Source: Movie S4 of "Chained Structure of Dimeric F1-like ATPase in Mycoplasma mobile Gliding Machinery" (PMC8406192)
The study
M. mobile glides on solid surfaces using ATP. Inside the cell, its machinery contains chains of repeating particles. The authors purify these particles and examine their structure by negative-staining electron microscopy and high-speed atomic force microscopy (HS-AFM).

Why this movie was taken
To view the lateral protrusions of the isolated particle more clearly, in liquid. No cells are filmed. Particles purified from the M. mobile strain P476R gli521 (a mutant that glides normally) lie on mica in buffer with no ATP listed, at 24 to 27°C, and are scanned by a probe. There is no fluorescence: colour shows height, with brighter meaning higher above the surface. Red triangles, added by the authors, indicate protrusions. Single panel, 120 by 120 nm (120 by 120 pixels scanned; about 5 movie pixels per nm). One scan every 0.5 s; the printed clock runs from 0.0 to 2.0 s over 5 frames.

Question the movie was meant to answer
What do the particle's lateral protrusions look like in liquid, and do their shape and position change or stay the same over time?

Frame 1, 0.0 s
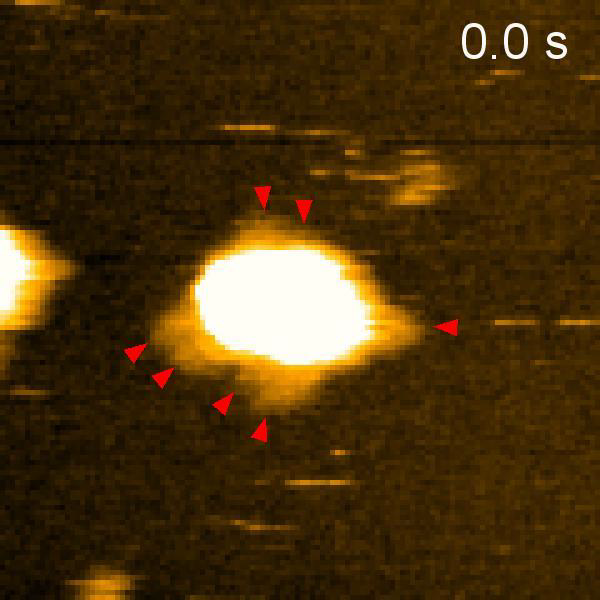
Mycoplasma mobile glides when leg proteins on its surface repeatedly catch and release sialylated sugars on a solid surface, powered by ATP. Inside the cell, chains of particles are thought to supply that force; earlier work found that chain proteins include relatives of the F1-ATPase catalytic subunits, suggesting an ATP-driven motor adapted from a rotary enzyme. Here the particle is isolated from chain, membrane and legs. With no ATP listed, no powered cycle is expected, so the scans test whether its side projections are stable parts of the structure or flexible, shifting ones.

At this first scan the particle sits on mica as a compact, elongated body, roughly 35 by 23 nm across its tallest part, close to the 35 by 25 nm that cryo-EM gives for a single twin motor of two joined F1-like units (PMC11864180). Its top exceeds the height scale, so those units cannot be resolved. Lower protrusions reach about 8–12 nm beyond this core: one tapers from one end, and others emerge along both long sides and at the opposite end. The seven marked sites resolve into only four lobes, broadened by the probe. In that cryo-EM work, densities at six outer sites were assigned tentatively to the glycolytic enzyme phosphoglycerate kinase, suggested to help join chains into sheets; the paired lobes may be these molecules, but this is a guess. A neighbouring particle, cut off by the scan edge, has a taper pointing the same way, so the taper may partly reflect how the probe comes down off a tall object. One scan cannot show whether any protrusion moves.

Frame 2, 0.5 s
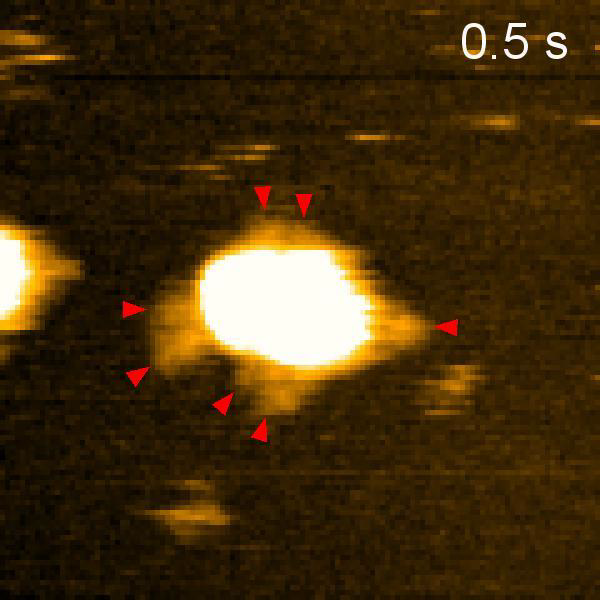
The particle's protrusions seem to differ in how far they move. The body stays put, and so do the tapered end and the pair on the long side nearest the two end protrusions, to within about a nanometre. At the end opposite the taper, however, the two protrusions spread apart and shift away from that side pair. One marked tip moves about 7 nm along the end, the other reaches about 5 nm farther out, and together they turn a single pointed lobe into a broad, blunt one. The lobe's centre moves only 2–3 nm, so this is a change of shape more than a swing of the whole lobe. The edge between it and the neighbouring side lobe draws in by 2–3 nm, leaving a clear gap. Because the body did not rotate with them, this looks like local flexing.

With no ATP listed, the likely cause is thermal motion of a flexible or loosely attached segment, perhaps nudged by the probe, rather than a power stroke. On the other long side, the second protrusion reaches only about 1 nm further, too little to count as movement. Later scans must show whether the end lobe keeps shifting.

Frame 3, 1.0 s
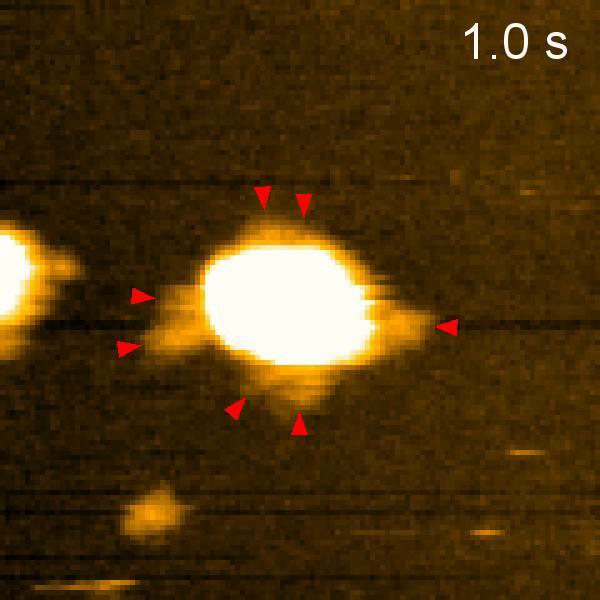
The particle's flexibility is not confined to its end lobe. The pair of protrusions on the neighbouring long side, which held still over the last interval, now shifts toward the tapered end. Its highest-reaching peak moves about 4–5 nm, less than the 7 nm between the hand-placed marks, and its partner's mark moves about 3 nm, while the body moves less than 1 nm. A faint trace still reaches out near the old tip position. The end pair shifts 3–5 nm the opposite way, widening the gap between the two lobes. One end protrusion now stands out as a longer finger beside a shorter one.

The earlier idea that this side pair is firmly held was therefore premature; only the taper and the pair on the far side have kept their places. Since the lobes move in opposite senses around the body, whole-particle rotation or drift cannot explain this. With no ATP listed, thermal flexing remains likeliest, perhaps with brief sticking to mica or pushing by the probe.

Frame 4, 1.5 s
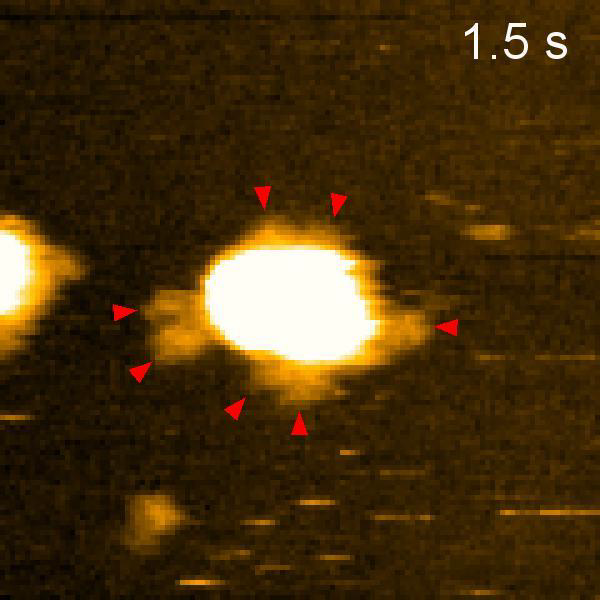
The flexing continues, and partners within one pair can change separately. On the long side that had so far stayed still, the protrusion farther from the taper holds its place, while its partner's marked tip now lies about 6 nm closer to the taper. Their shared lobe has splayed into a peak and a lower shoulder, as the edge there fills out by 2–3 nm. This is the smallest of the changes seen so far, only modestly above the scan-to-scan noise.

The end pair moves more. Both marked tips shift about 4 nm, toward the other long side, but the longer finger pulls in while its shorter partner reaches farther out, so they are now similar in length with a notch between them. The body, the taper and the other side pair stay within about 1 nm, apart from a slow drift that the neighbouring particle shares.

Such uncoordinated shifts fit thermal motion of flexibly tethered segments better than a shared stroke, though probe contact could contribute, and scans 0.5 s apart would miss faster motion. The taper's steadiness does not show that it is rigid, because a tail left by the probe descending from the tall body would also keep its place.

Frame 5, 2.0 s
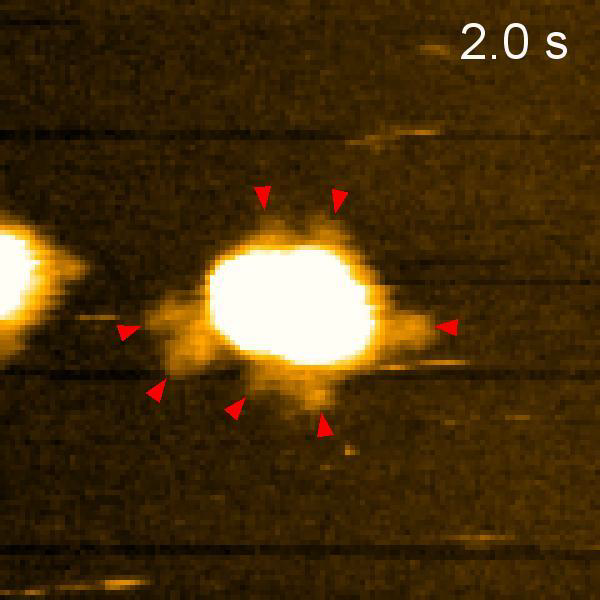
The particle's protrusions keep flexing around a stable body, and splitting within a pair now appears on the second long side too. There, the protrusion nearer the taper narrows and lengthens by about 2 nm into a separate finger; its mark is placed 4–5 nm nearer the taper, but its peak shifts only about 2 nm. Its partner stays in place as a low shoulder. The end pair swings 3–5 nm toward this side, narrowing the gap to it. On the opposite side, the lower shoulder becomes a distinct peak about 10 nm from its partner, although both marked tips hold to within a nanometre.

Seven protrusions are marked in every scan, but only now are nearly all of them distinct; earlier, partners shared lobes. The four main outgrowths persist throughout, so they are probably built-in parts, with at least the end and side ones flexibly attached. The taper again keeps its place, which a probe tail could also explain. With no ATP listed, thermal motion remains likeliest, with possible probe or mica effects. Such give might help links tolerate movement within a chain, but that is a guess.

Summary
*Mycoplasma mobile* glides when surface legs catch and release sialylated sugars, probably driven from inside by chained particles with F1-ATPase-like subunits. Here one such particle, isolated and with no ATP listed, shows a stable body about 35 nm long with lower protrusions marked at seven sites: a tapered end, a pair on each long side, and a pair at the other end. By 0.5 s the end pair had spread and shifted away from one side pair. It swung further until 1.0 s, then turned back by 1.5 and 2.0 s. On that neighbouring side, the lobe shifted toward the taper at 1.0 s and sharpened into a finger at 2.0 s. On the opposite side, a shoulder emerged beside one protrusion at 1.5 s and formed a distinct peak at 2.0 s. The taper kept its place. Uncoordinated timing and the end pair's reversal fit thermal flexing better than an ATP-driven stroke, though probe or mica effects could contribute.

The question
The protrusions look like short, blunt lobes or fingers reaching about 8–13 nm beyond the tall core, mostly paired and often merged. Only four lobes are distinct at first and nearly all seven protrusions at the end, so the persistence of each one rests partly on the authors' marks. Their shape and position change. Moving marked tips shift about 3–7 nm between scans, while the lobes' own peaks on one long side move less, about 2–5 nm. The body shifts less than 1 nm per scan, in a slow drift of about 2 nm that the neighbouring particle shares. The end pair changes at every interval and by far the most; one side pair changes at 1.0 and 2.0 s, and the other, weakly, at 1.5 and 2.0 s. The movie answers clearly that the end and one side lobe change in this particle. It answers only partly what they look like, because probe width blurs them, and it does not show why they move. Five scans of one particle cannot establish generality.

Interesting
1. All three pairs end wider apart than they began: about 7–8 nm between marked tips at first, and 12–16 nm at the end. Cryo-EM of this twin motor found densities at six outer sites, tentatively phosphoglycerate kinase, a glycolytic enzyme that makes ATP; their weakness was put down to flexibility (PMC11864180). Six paired lobes here could be these molecules settling onto mica, but the match is a guess. Confidence: low. Longer scans at varied force, and particles with this enzyme labelled or removed, would test it.

2. The neighbouring particle also keeps a taper, pointing the same way. In the paper's other three movies the same side of the particle slopes farther out, in one as long streaks, so the taper may be partly a probe tail rather than a rigid part. Confidence: low to moderate. Rotating the scan direction would test it.

3. The saturated top hides the motor's two halves here; dents of 1–2 nm in its outline occur in every scan and say nothing about them. The companion movies, with their tops in range, show two peaks about 10.5–11 nm apart, in keeping with the two joined F1-like units of the cryo-EM structure. In one, both peaks are lost over several seconds while the low end protrusion remains, suggesting that it is held by the particle's base. Confidence: moderate. Scans with ATP or a non-hydrolysable analogue would show whether nucleotide changes the flexing, but they would need to be long: the isolated internal structure turns over at most about 0.09 ATP per second per catalytic subunit (PMC6935860).

